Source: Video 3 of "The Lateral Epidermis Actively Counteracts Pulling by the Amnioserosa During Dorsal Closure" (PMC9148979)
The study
The authors examine how two neighbouring epithelia, the flat amnioserosa (AS) on the dorsal side and the lateral epidermis beside it, interact mechanically around dorsal closure. They use laser cuts, genetic changes and CaLM, a light-based method in which UV releases caged calcium in chosen cells in order to activate non-muscle myosin II.

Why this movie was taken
It tests CaLM in three neighbouring AS cells of a living embryo at the elliptical stage, before dorsal closure starts. The embryo was injected with caged calcium (1 mM NP-EGTA, AM) and the target cells were lit with a 375 nm laser. E-Cadherin-GFP (grey) marks cell outlines; yellow lines mark the three target cells. Single panel, with large AS cells above and narrow epidermal cells along the bottom; their border is the leading edge. The clock reads min:s; 00:00 is the first frame after UV, and 31 frames run to 05:00, about 10 s apart. The scale bar length is not stated.

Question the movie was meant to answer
After calcium uncaging, what happens, if anything, to the area of the target cells and to the position of the nearby leading edge?

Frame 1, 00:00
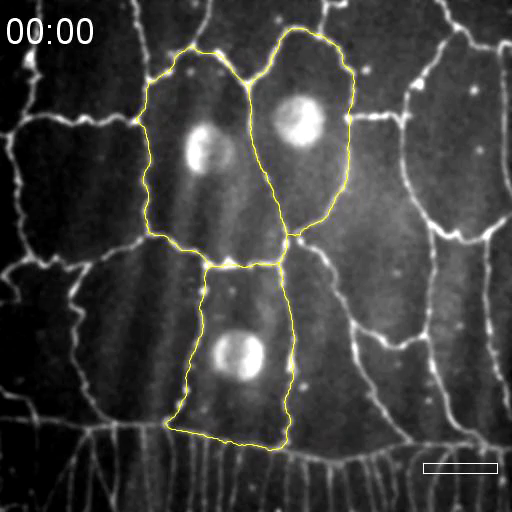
The amnioserosa is a sheet of large, flat cells joined at E-Cadherin junctions to the narrow lateral epidermal cells, and the shared border is the leading edge. Actomyosin in each amnioserosa cell pulls on its junctions, so force generated in one cell can pass to its neighbours and on to the epidermis. From other work, these cells pulse and later contract as closure proceeds [PMC4656187]. CaLM tests that coupling: UV frees calcium from NP-EGTA, which should raise myosin II activity and so shrink the chosen cells. In earlier CaLM work in this embryo the contraction required Rho kinase and came with more medial myosin II, while the step linking calcium to it was unknown [PMC6893293].

At this moment the three targets are still broad, and no contraction can be judged from one frame. Two lie side by side and the third links them to the epidermis, its ventral side forming part of the leading edge, so a pull could reach that border directly. The leading edge is continuous and gently bowed toward the epidermis beneath and beside this cell. Several amnioserosa junctions are wavy, which suggests that they are not uniformly taut, though shape alone does not measure tension. The bright discs inside only the targets probably mark the UV exposure, so I would not read them as E-Cadherin accumulation or a calcium signal.

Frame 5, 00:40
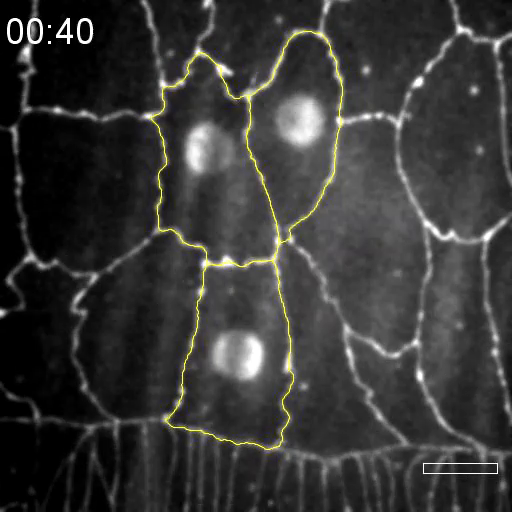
The two dorsal target cells have begun to contract, while the third, beside the epidermis, has changed little. The sides of the pair facing untreated cells move inward, slowly for the first 20 s on the far side of one cell and then faster. That lag would fit time needed for calcium to activate myosin II and for tension to build, though neither is imaged.

The surrounding sheet yields to the pull: vertices on both flanks converge on the pair, and junctions running into one flank lengthen and lose their waviness, as expected if slack is taken up. The dorsal junction of one target folds inward instead, perhaps because it is locally slack. The leading edge shows no clear displacement yet. Spontaneous amnioserosa pulses could look similar, so persistence will matter. The bright discs stay fixed while the cells move, which supports reading them as exposure marks, probably on the overlying vitelline membrane.

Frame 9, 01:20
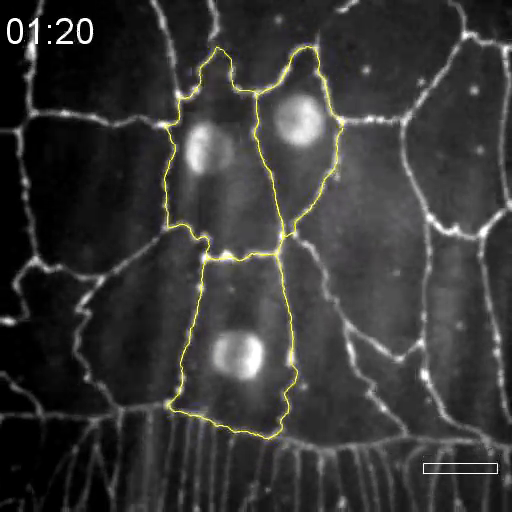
The amnioserosa contraction has now reached the epidermis: from about 01:00 the leading edge moves toward the amnioserosa, most under the third target and just beside it, and less than half as far at the edges of the view. Dorsal cells away from the targets do not make the same ventral-to-dorsal shift, so sheet drift alone cannot explain it. The third target is not yet clearly contracting: it shortens very slightly, but its area is almost unchanged and its dorsal junction rises too. It is therefore mostly carried toward the shrinking pair, passing on their pull. Its untreated neighbour on one side loses more than a tenth of its area, so that cell may be contracting or being squeezed, and could help lift the edge.

The two dorsal targets no longer behave alike. One retracts its dorsal end and loses about a quarter of its area in these 40 s, while its lateral vertex becomes a sharp corner on a lengthened, straightened neighbouring junction, as expected where a neighbour resists. The other loses only a little more, early on, and then holds its area while its dorsal end is drawn into a thin lobe, perhaps held at its tip by a dorsal junction. Persistence for over a minute fits myosin II activity after uncaging, although a slow spontaneous pulse is not yet excluded.

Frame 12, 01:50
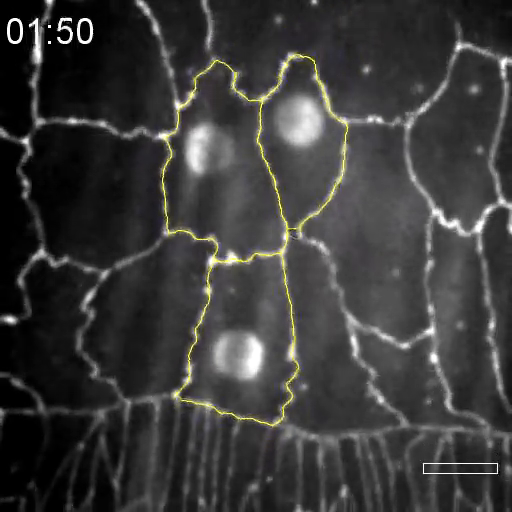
The third target is now the treated cell that contracts, losing more than a tenth of its area, and the leading edge advances faster toward the amnioserosa. The cell's epidermal side rises while its dorsal side stays almost in place, so its own pull now probably contributes. The two dorsal targets retract their dorsal ends but have stopped losing area: one widens slightly and the other rounds out on its ventral flank, each regaining about 2%. Neighbours may be resisting, or the cytoplasm may be redistributing under continued tension.

The untreated cells beside the pair, on both flanks, shrink by roughly a tenth. They could be contracting or recoiling after being stretched. The leading edge also rises well beyond the third target on one flank, by about two-thirds as much as beneath it, and less on the other, so its movement is less local than before. Junctions dorsal to the targets shift ventrally while the ventral ones rise, which excludes simple drift. The epidermal border may be spreading the pull, but untreated amnioserosa cells probably add to it; without imaging myosin, I cannot separate these.

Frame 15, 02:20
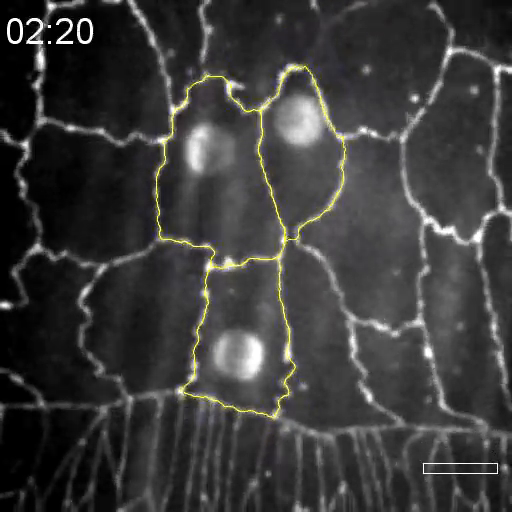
The third target goes on contracting, losing about a seventh of its area, and now narrows as well as shortens. Its dorsal junction descends, its leading-edge side rises, and its sides draw in by roughly a tenth. Narrowing along with shortening suggests pull generated within this cell, probably by myosin II, rather than the passive stretch expected if the dorsal pair were simply hauling on it.

The dorsal pair still retract their dorsal ends steadily but lose little area, because one keeps bulging into its untreated neighbour. The surrounding sheet also contributes visibly. On the other flank, the untreated cell next to the pair loses about a sixth of its area as its far side moves toward the targets, while its dorsal junction shifts ventrally and stays wavy rather than being pulled straight. The neighbour facing the bulge shrinks too, by about a tenth, perhaps partly compressed. Shrinkage on both sides strengthens the case for contraction in untreated cells, pulsed or induced by stretch. Leaked calcium is less likely, since in other epithelial cells of this embryo the calcium rise stayed within the target [PMC6893293].

The leading edge keeps advancing under the third target, but at about half its earlier speed. It rises less on both flanks and hardly moves farthest away.

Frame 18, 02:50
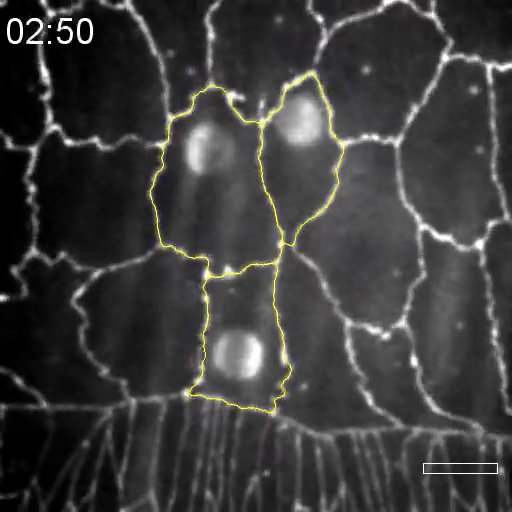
The third target cell goes on contracting, but the leading edge has nearly stopped advancing. The cell loses about a sixth of its area: its dorsal junction descends and its sides, especially the one facing the neighbour on the bulging flank, draw inward, and that neighbour widens slightly. Along the leading edge, the ends of this cell's border move closer together and only one still rises slightly, so the epidermis may now be resisting the pull.

The dorsal pair mostly shift ventrally as their lower borders descend too. One holds its area while its bulge becomes angular; the other narrows ventrally. Their dorsal ends sharpen where junctions attach, supporting the idea that dorsal tension holds them.

More distant amnioserosa vertices also move ventrally, so part of this is sheet-wide movement. The untreated cell facing the bulge shrinks a little further, and on the other flank a small cell at the leading edge shrinks as its far side moves strongly inward, while the larger cell beside the pair now holds its area. Spontaneous pulses or induced contraction could explain this; without myosin imaging, neither is settled.

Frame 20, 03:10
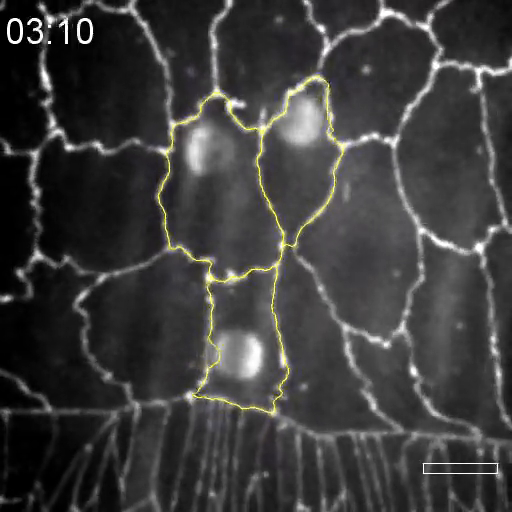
The contraction has changed direction: targets beside the former bulge now narrow across the dorsoventral axis, and the leading edge no longer advances. The bulging dorsal target draws its free flank inward while its dorsal end keeps retracting, so it loses area again. Its untreated neighbour widens, which suggests renewed pull within the target rather than a push from outside, although nearby sheet also shifts the same way. Its partner changes little, its dorsal lobe becoming blunter.

The third target narrows with little further shortening, mostly from the same flank. The sharp notch in its outline follows the exposure disc, while a faint junction continues outside it, so I would not count it as contraction.

This cell's border on the leading edge shortens. Its corner on that flank slips slightly ventrally while the other holds, and neighbouring stretches of the edge also move ventrally. The epidermis is probably resisting, but dorsal vertices descend too, so sheet-wide movement, or relaxation of the dorsoventral pull, could explain the slight retreat.

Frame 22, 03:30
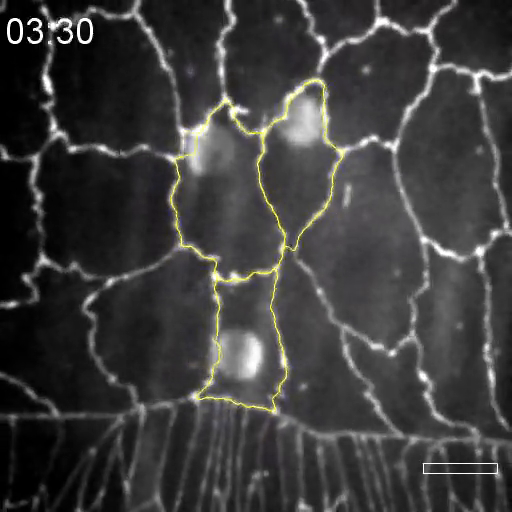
The target cells keep narrowing while untreated cells on both flanks relax. The formerly bulging dorsal target narrows by roughly a tenth as its free flank moves inward, faster in the second half, and its dorsal end retracts. Because this second contraction follows about two minutes without area loss, it could be a fresh pulse in a primed cell rather than one unbroken response to uncaging. The third target, by contrast, has contracted without pause; it now narrows from the same side by about a tenth, with almost no further shortening, which fits lasting activation better. Its true junction has moved in to meet the exposure disc; at the dorsal target's corner, however, the drawn outline cuts inside the visible junction and exaggerates the loss. The other dorsal target mainly shifts ventrally.

The untreated cells beside the pair each widen by about 6%, and a small leading-edge cell widens as its far junction moves away. Reversal after earlier shrinkage fits spontaneous amnioserosa pulses, which take 1.5–6 min in other embryos [PMC4656187], though passive stretch by the targets is possible.

The leading edge holds or rises slightly beneath the third target while flanking stretches sink with the surrounding sheet. The target is therefore probably still resisting that ventral movement, keeping the local bow.

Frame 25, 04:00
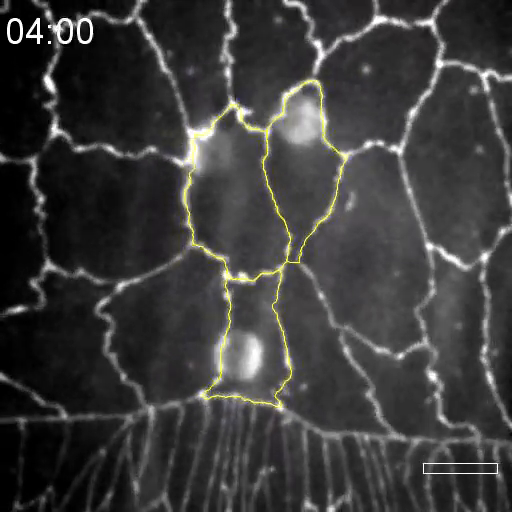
The formerly bulging dorsal target keeps contracting but is slowing, losing about 7% of its width. Its free flank moves inward about twice as far as the border with its partner. The adjacent untreated cell widens by roughly a tenth, while the ventral neighbour is carried along and loses a little area, so the pull probably extends at least one cell beyond the targets. Much of the sheet also shifts the same way, but by less.

The third target narrows at its waist by about a tenth and barely shortens. Its partner above changes little overall; its abrupt ventral extension is a change in the drawn outline. The junction now crosses the fixed exposure disc, further supporting its being an external mark.

On the opposite flank, the dorsal untreated cell keeps widening, consistent with relaxation or passive stretch while the targets stay contracted. The untreated leading-edge cell directly beside the third target on that flank shrinks instead, by nearly a tenth, so shrinkage at the epidermal border is not confined to treated cells. The leading edge creeps dorsally only beneath the third target and close beside it; flanking stretches hold or sink slightly. The epidermis therefore keeps its local bow, probably because narrowing cells transmit little dorsoventral pull.

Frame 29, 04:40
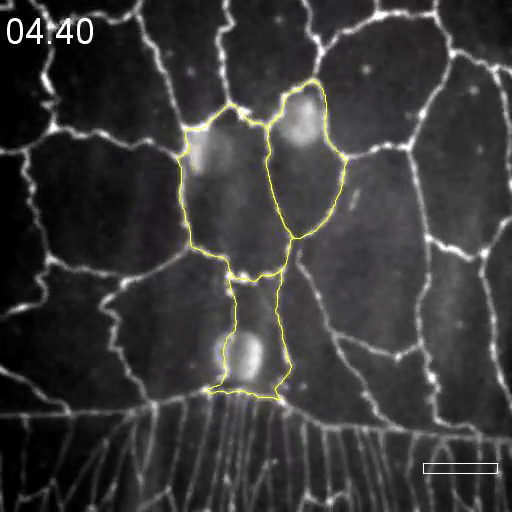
The dorsal target that had been narrowing now partly re-expands, while the third target still contracts. In the first target, the free flank moves back outward, mostly in the second half of the interval, while the border with its partner barely shifts, widening the cell by roughly a tenth. Its untreated neighbour is displaced outward without clear narrowing, so the pull may come from farther across the sheet. Falling calcium and myosin II activity could also let the target yield: in other epithelial cells of this embryo uncaged calcium returned almost to baseline within a few minutes, although most contracted cells there stayed small for longer [PMC6893293]. The targets are thus not equally or lastingly activated.

The partner's ventral flank rounds out; its shorter tip is a redrawn outline, not contraction. The third target narrows and shortens by about 8% each, so it loses roughly a seventh of its area, and the untreated leading-edge cell on its far flank shrinks by a similar fraction.

The leading edge rises again, faster late, but flanking stretches rise about as much, and many untreated dorsal vertices also move dorsally. The target pair's lower borders stay nearly in place. Sheet-wide movement therefore probably explains much of this advance, with the third target adding at most a local pull.

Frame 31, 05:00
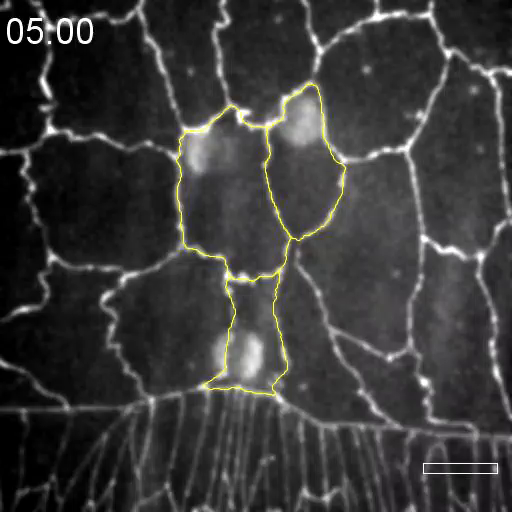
The third target cell is still contracting slightly as the movie ends, by about 4% of its area, while the dorsal target that had begun to yield almost stops re-expanding. That cell's ventral part widens by several percent, but its area rises only about 1%. Its untreated neighbour now narrows, and the untreated cell on the other side of the pair shrinks by a similar 7–8%, so both may be contracting together rather than only being displaced. The partner lowers its dorsal end and narrows its lobe a little, although much of the sheet on that side shifts the same way.

The third target shortens because its leading-edge side rises while its dorsal junction holds. The leading edge rises at least as far well beyond the target on one flank and less on the other, so local pull explains only part of this step; renewed shrinkage of untreated cells is a likely contributor.

By five minutes, the targets remain smaller than at the start and the leading edge still bows dorsally beneath them. The untreated cells beside the dorsal pair have shrunk and widened but are back near their starting areas, a useful comparison within the embryo, whereas those on either side of the third target have lost about a third of theirs. That supports force passing from contracting amnioserosa cells to the epidermis, but without myosin imaging, contraction of untreated cells cannot be excluded as a contributor.

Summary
Amnioserosa cells pull on E-Cadherin junctions through actomyosin, so contraction in a few cells can move their neighbours and the attached epidermis. CaLM is designed to raise calcium and thereby activate myosin II, but the movie shows only cell shape. The two dorsal targets contracted first: one lost about a quarter of its area by 00:50 and then held it, the other about two-fifths by 01:30. The leading edge began advancing at about 01:00, while the third target, beside the epidermis, was still unchanged in area, so the first pull came from elsewhere. From about 01:20 the third target contracted without pause until 05:00. The edge made roughly two-thirds of its advance by 02:20, then almost stalled, and rose again after 04:00. One dorsal target contracted a second time from about 02:50 to 04:00 and then partly re-expanded. Untreated cells on both sides of the pair widened at first, shrank to about 02:40, widened to about 04:30 and shrank again, a rhythm within the 1.5–6 min range of amnioserosa pulses [PMC4656187]. Distant parts of the edge rose, sank and rose roughly with them. Under the third target the edge did not sink back.

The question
The targets contract and the nearby leading edge moves toward the amnioserosa. From 00:00 to 05:00 the dorsal pair lose about 40% and 50% of their outlined area and the third target about two-thirds, slightly exaggerated where the outline crosses the exposure disc. Under the third target the edge advances about two-thirds of a scale bar, against roughly 0.15–0.3 on the far flanks and just under half close beside it on one side, and its bow reverses from ventral to dorsal. The frames at 01:50 and 02:50 show most of this advance. The untreated cells beside the dorsal pair end near their starting areas, which favours an effect of uncaging there. The untreated cells on either side of the third target, however, shrink by about 30–40%, so not all the edge movement can be assigned to the treated cells. The movie answers clearly what happened to area and edge position, but only partly whether uncaging caused it: it has no pre-UV baseline, UV-only embryo, calcium signal or myosin signal. In earlier CaLM work, UV without caged calcium left cell area largely unchanged in the lateral epidermis [PMC6893293].

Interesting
The leading-edge border of the third target shortens by roughly 40%, and epidermal junctions beneath it crowd together. Shortening is clear; whether the epidermal cells are passively squeezed or their actin cable contracts is uncertain. Myosin imaging and cutting the cable before uncaging could separate these.

The third target responds about a minute later than the pair, yet loses the most area, and its untreated flanking neighbours shrink with it, starting before it does. I am confident of the order, not the cause: calcium dose, attachment to stiff epidermis, pulsing or a response to stretch could contribute. A calcium sensor with myosin imaging, and uncaging each cell alone, would test this.

The dorsal junctions of the pair fold, and short E-Cadherin-bearing spurs persist there at 02:50–05:00. They may be slack junction buckling faster than membrane is removed; in other work, ruffled amnioserosa junctions lose their excess length through endocytosis [PMC6291457]. I am moderately sure they are real folds, but not of their origin. Three-dimensional imaging with a membrane marker, and blocking endocytosis, could test it.

